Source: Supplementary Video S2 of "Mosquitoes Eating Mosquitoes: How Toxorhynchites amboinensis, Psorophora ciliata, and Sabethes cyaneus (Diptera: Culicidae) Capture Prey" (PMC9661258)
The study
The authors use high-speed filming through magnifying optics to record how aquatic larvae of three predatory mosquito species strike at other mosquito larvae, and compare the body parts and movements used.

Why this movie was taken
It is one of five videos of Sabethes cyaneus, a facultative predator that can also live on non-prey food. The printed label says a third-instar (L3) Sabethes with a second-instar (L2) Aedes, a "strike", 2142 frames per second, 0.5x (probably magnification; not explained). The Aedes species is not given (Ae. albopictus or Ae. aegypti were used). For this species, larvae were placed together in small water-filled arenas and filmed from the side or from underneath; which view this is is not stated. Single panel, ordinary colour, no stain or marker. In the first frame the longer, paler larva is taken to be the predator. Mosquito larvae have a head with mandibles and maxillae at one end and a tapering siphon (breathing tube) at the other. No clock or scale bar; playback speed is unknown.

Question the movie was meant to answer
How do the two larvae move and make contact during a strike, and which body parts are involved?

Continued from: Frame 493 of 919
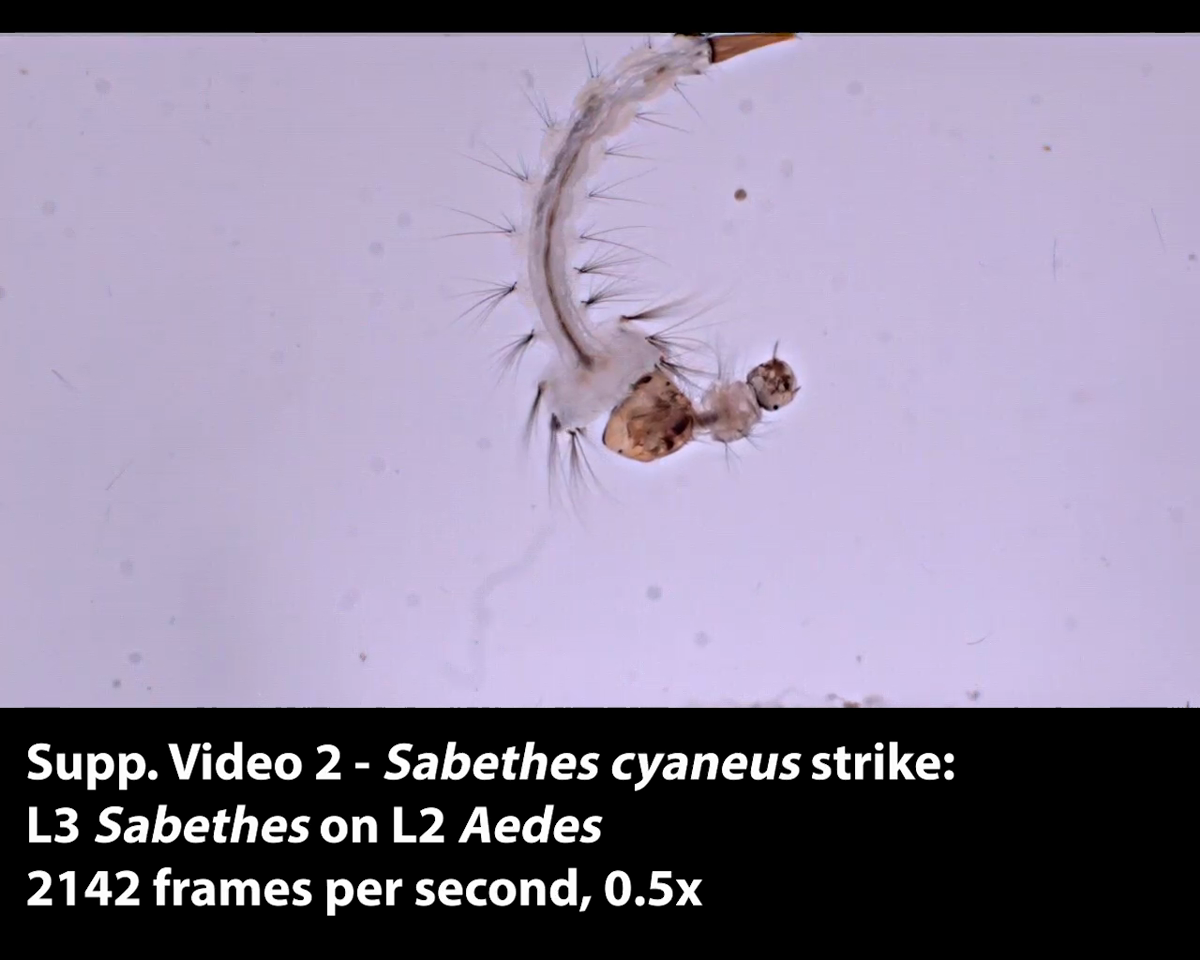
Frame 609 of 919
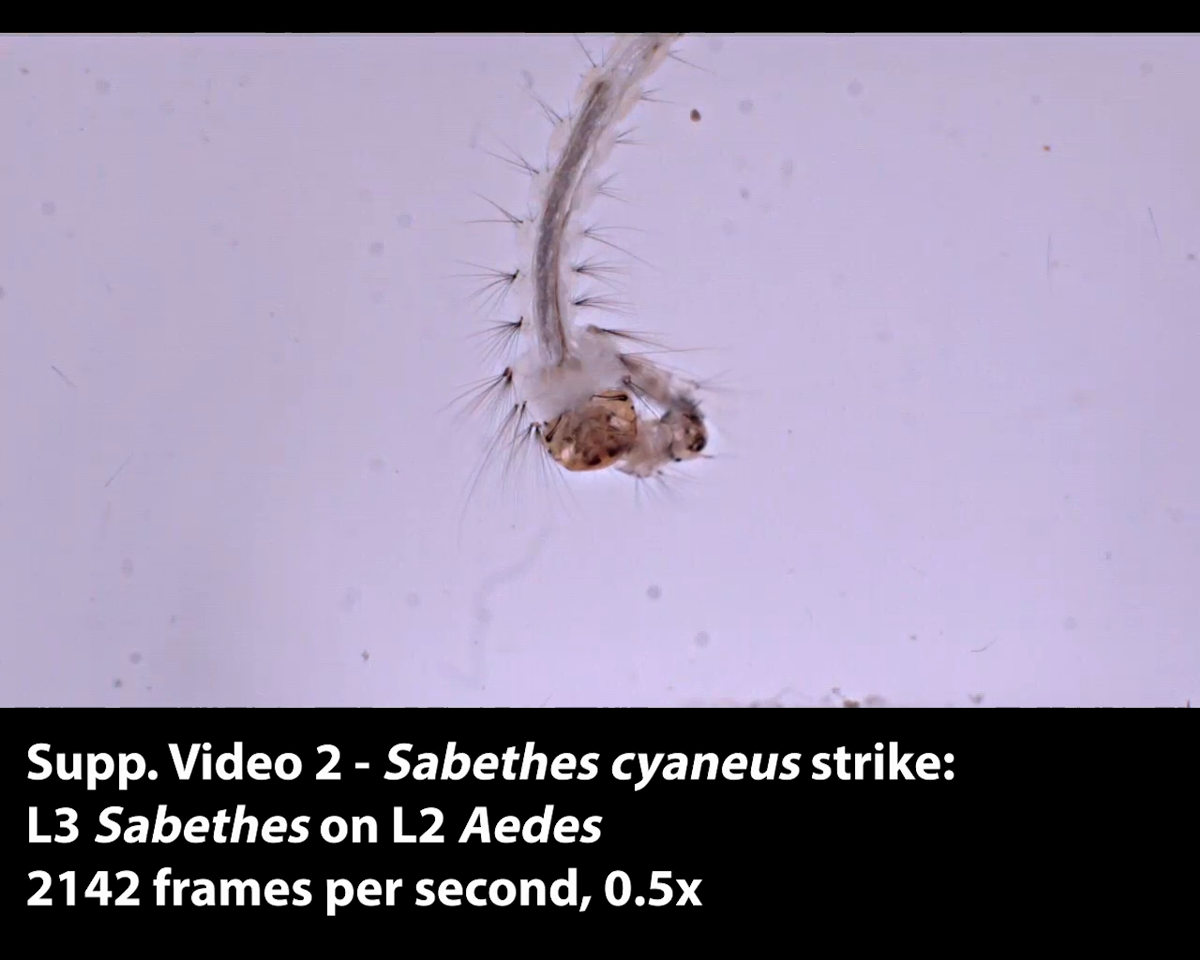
The Sabethes keeps its hold and appears to draw the Aedes closer while the prey sweeps its tail through another struggling stroke. Over about 54 ms, if every recorded frame is shown, the narrow front abdomen that bridged prey thorax and predator head shortens, mostly after the first third, until the thorax lies against the mouth region. The mouthparts may be working the prey inward, but turning of either body could shorten the view, and the bite stays hidden.

The Aedes' rear abdomen emerges from behind the predator's thorax, fold first. It then opens outward with its tip trailing, and finally swings round until the siphon reaches its own head. A bend leading a dragged tip suggests active muscle flexion, reversing the earlier backward swing. With the front abdomen held, this side-to-side beat swings the tail without producing escape.

The predator's trunk continues to straighten slowly, so holding seems to depend on the head while the strike muscles relax.

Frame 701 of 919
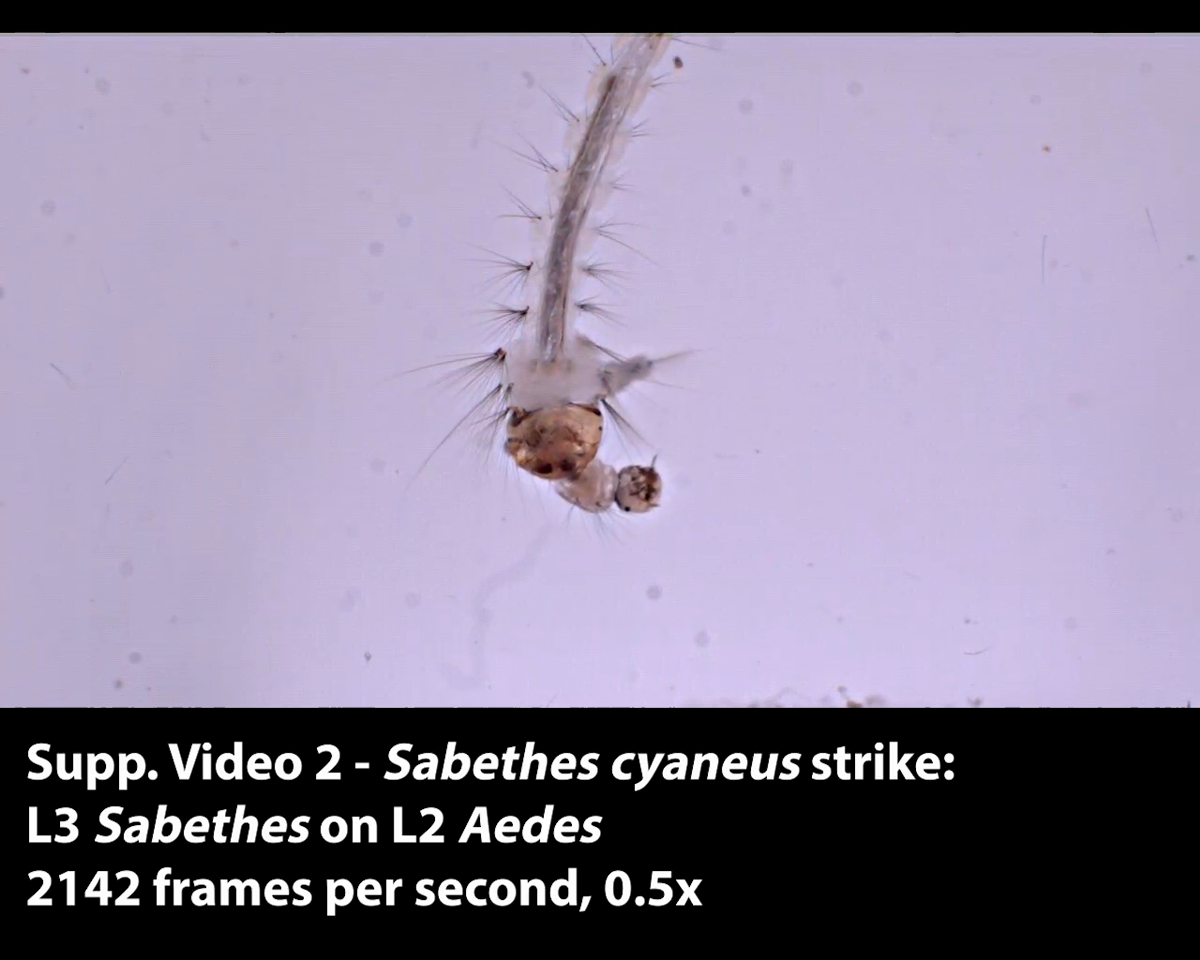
The Sabethes keeps its grip and swings the Aedes round as it brings its own head back into line with its straightening trunk. Over about 43 ms, if every recorded frame is shown, the prey's head and thorax pivot with the predator's head from beside it toward its front, at nearly constant distance. This matches a mouthpart hold, although the bite is still hidden. The drawing-in suggested earlier has not visibly continued.

The Aedes reverses its tail stroke again. Its siphon stays near its own head for roughly the first third, then parts from it and swings back as the rear abdomen withdraws behind the predator's thorax. The tail finally points outward and blurs, perhaps leaving the focal plane. Alternating flank muscles probably drive this repeated beat, with predator head rotation contributing. The prey's head also turns until both antennae and a distinct neck show, so the front end is rolling, by its own twisting or the predator's handling, without breaking free.

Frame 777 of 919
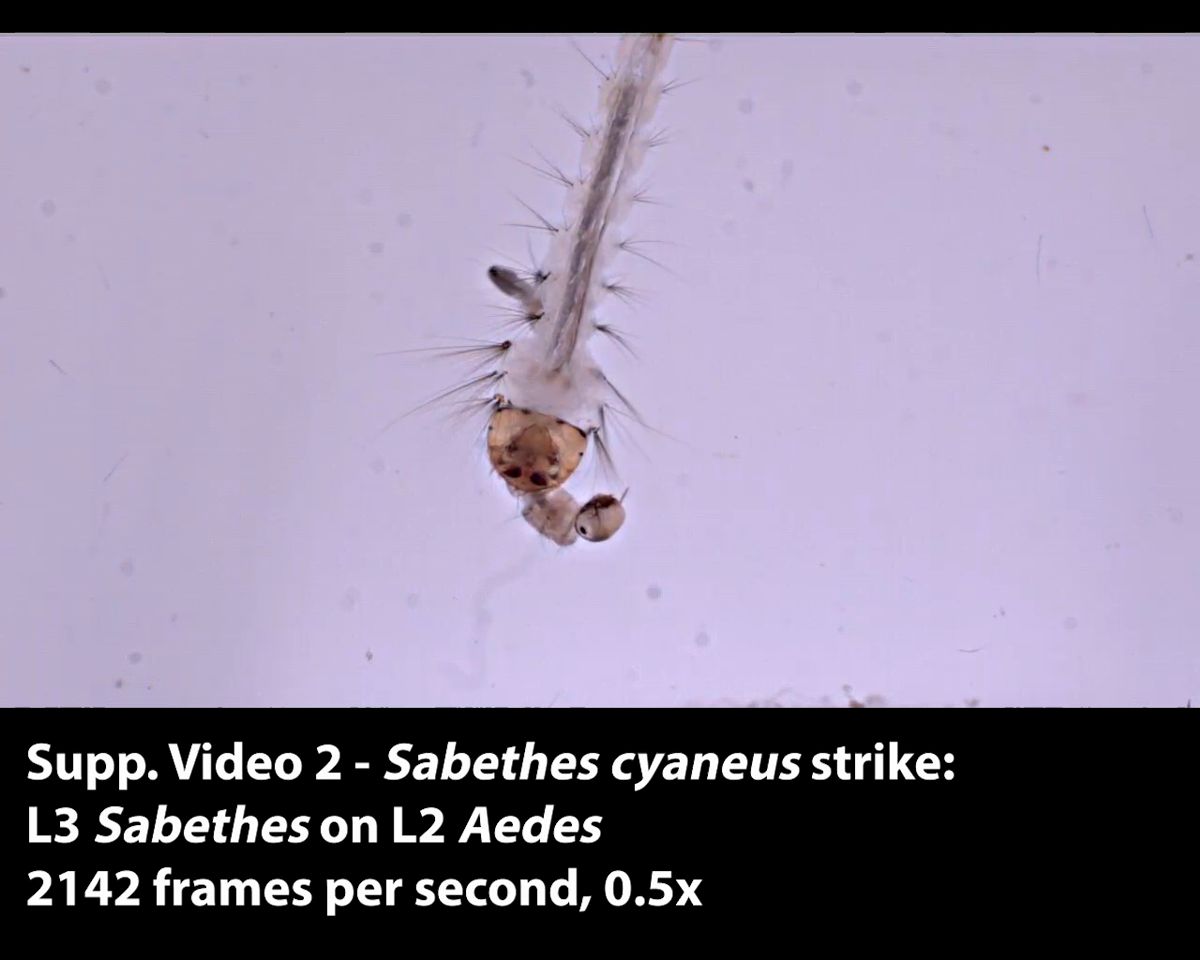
The Sabethes keeps the Aedes fixed at its mouth while the prey carries its backward tail stroke right across the predator's body. Over about 35 ms, if every recorded frame is shown, the prey's siphon and pale anal segment swing from pointing outward to lying along the predator's flank. They vanish behind its trunk, and the siphon then emerges on the opposite side. The prey's head and thorax barely change their distance from the predator's head, so the rear abdomen is probably being driven by flank muscles about a held front end. The stroke generates movement but no escape.

The predator's head turns further into line with its nearly straight trunk, bringing the prey more directly in front. Two dark structures, probably hardened mandibles seen through the head capsule, lie just inside its front edge, where the prey's body meets it. The same pair showed before the strike, when no prey was at the mouth, so they mark where the mouthparts lie but not that they are closed on the prey; the grip is still inferred from the shared movement. The prey's head also rolls into side view, showing one eye, by its own twisting or the predator's handling.

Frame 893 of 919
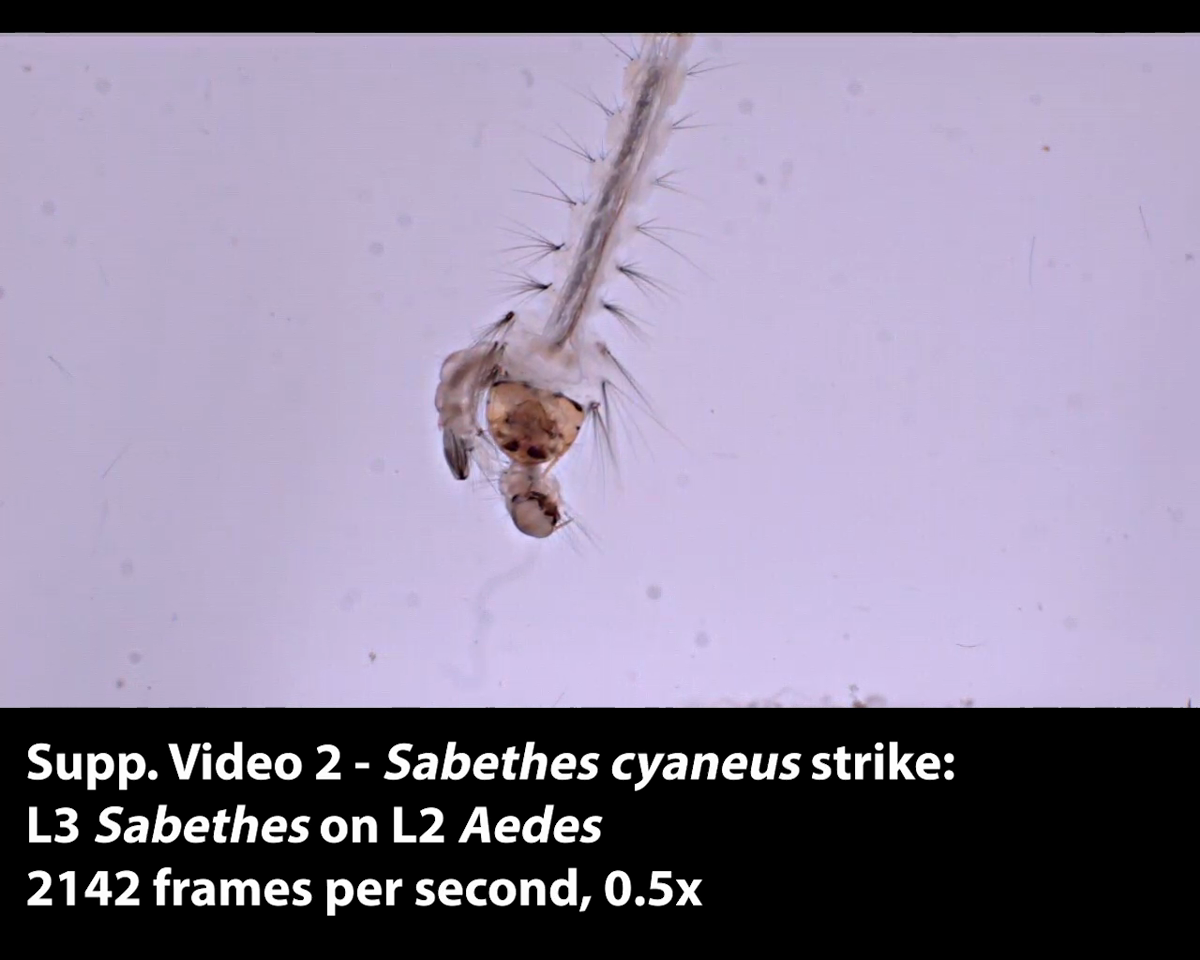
The Sabethes still holds the Aedes at its mouth while the prey's tail stroke wraps around the predator's front end without freeing it. If every recorded frame is shown, the interval lasts about 54 ms. In roughly the first half, the prey's rear abdomen emerges beside the predator's thorax and its siphon swings headward. It then settles into a slowly tightening curve along the head capsule. One-sided flank muscle contraction probably drives this, with the predator's body in the way. The predator's thoracic bristles on that side lose their outward fan and lie across the prey's abdomen, suggesting direct contact.

The prey's head and thorax pivot from the side to almost straight ahead of the predator's head, narrowing at the dark mouth parts. The exposed thorax also looks shorter, which could mean the prey is being worked inward or simply turning in view. The predator's trunk stays nearly straight, so holding needs little body bending; biting or swallowing is still not resolved.

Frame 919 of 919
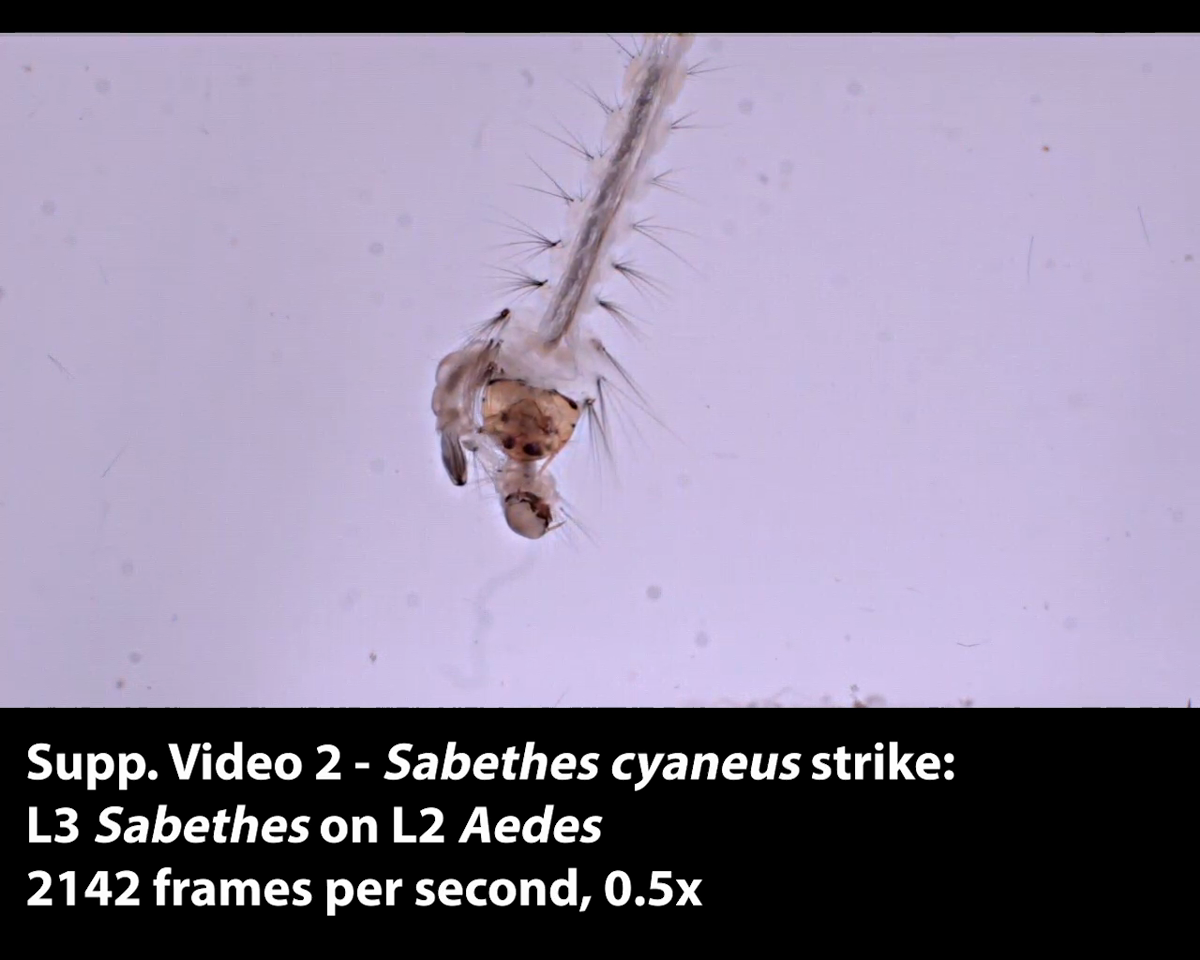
The Sabethes simply keeps its hold in these last frames, about 12 ms if every recorded frame is shown. Its head and front trunk drift slightly toward the side where the prey's abdomen is wrapped, and the prey's head and thorax move with them at nearly unchanged spacing, as expected for a mouthpart grip. The Aedes' rear abdomen stays curved along the predator's head capsule. With its tail stroke nearly stalled, the prey may be pausing between beats, tiring, or blocked by the predator's body; so short an interval cannot separate these.

The movie therefore ends with a captured, unswallowed prey. The Sabethes' whole-body curl, with its tail apparently sweeping or blocking the Aedes, brought prey and head together; the head then kept hold as the trunk straightened. The closure of the mouthparts was never visible, so the bite itself remains an inference, and neither killing nor feeding is shown.

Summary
Two larvae bend soft, fluid-filled bodies with segmental muscles; the predator combines a whole-body curl with a mouthpart hold. Times assume every recorded frame is shown, counted from the start; near-repeated postures make them approximate. The Aedes bends first, straightening by 54 ms (frame 117), then folding until its head overlaps the Sabethes' mid-abdomen by 108 ms (frame 233). The Sabethes' head tilts, its antennae coming back into view, and then turns steadily toward the prey's side by about 20° before its trunk bends. At about 130 ms head and siphon swing toward the prey while the mid-abdomen bows away, and a tufted mouthpart process unfolds at about 133 ms (frame 287). The curl nearly closes within roughly 20 ms (frame 321, 149 ms), with the tail apparently sweeping the Aedes toward the head. The prey partly uncurls by 171 ms (frame 367) but does not escape. As the predator relaxes, its siphon separates from the prey by 187 ms (frame 401), yet the prey keeps moving with its head. The Aedes then beats its tail from side to side while its front abdomen stays at the mouth through 429 ms (frame 919).

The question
The movie answers partly. It clearly shows a whole-body strike: both ends of the Sabethes curl around the Aedes (frames 289–321) rather than the head lunging alone. Tail and siphon meet or cross the prey first (frames 295–307) and act as a probable scoop or barrier; the head arrives from the other side with a mouthpart process, probably maxilla or mouth brush, extended. That process disappears as the mouth meets the prey's trunk (frames 307–311), which may be the closure, but siphon and prey hide it. Retention depends on the head, because prey and head move together after the tail leaves (frames 401–919). Dark structures, probably mandibles inside the head capsule, lie next to the prey late on, but they look the same before the strike, so they do not prove a grip. The bite and the roles of mandibles versus maxillae remain inferred. A single view cannot separate touch from depth overlap.

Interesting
1. The head turns toward the prey's side for about 20 ms before the trunk bends, and mouthparts spread only with the bend (frames 233–289). Another filmed strike from this study shows the same early head turn. The predator may aim on first sensing prey, then strike after closer contact. Fairly sure of the order, unsure of the cue. Test: present a vibrating or touching probe on either side, with and without trimmed bristles, while filming the head.

2. The prey's rear abdomen moves inward with the predator's tail (frames 301–321), so the tail may deliver prey to the mouth, by contact or by pushed water. Fairly sure of the shared motion, less of the force; the prey could be curling itself. Test: film two views with tracer particles, and compare strikes after trimming tail bristles.

3. The held Aedes keeps reversing its tail strokes, each lasting roughly 45–70 ms (frames 401–893), against about 20 ms for most of its earlier fold. Yet just after capture its uncurling and refolding were still quick, each mostly done in about 7–12 ms (frames 347–397). Slowing thus follows capture with a delay, hinting at injury or fatigue more than restraint alone. Low confidence from one larva. Test: compare beats in free, harmlessly tethered and captured larvae, then inspect released prey for wounds.

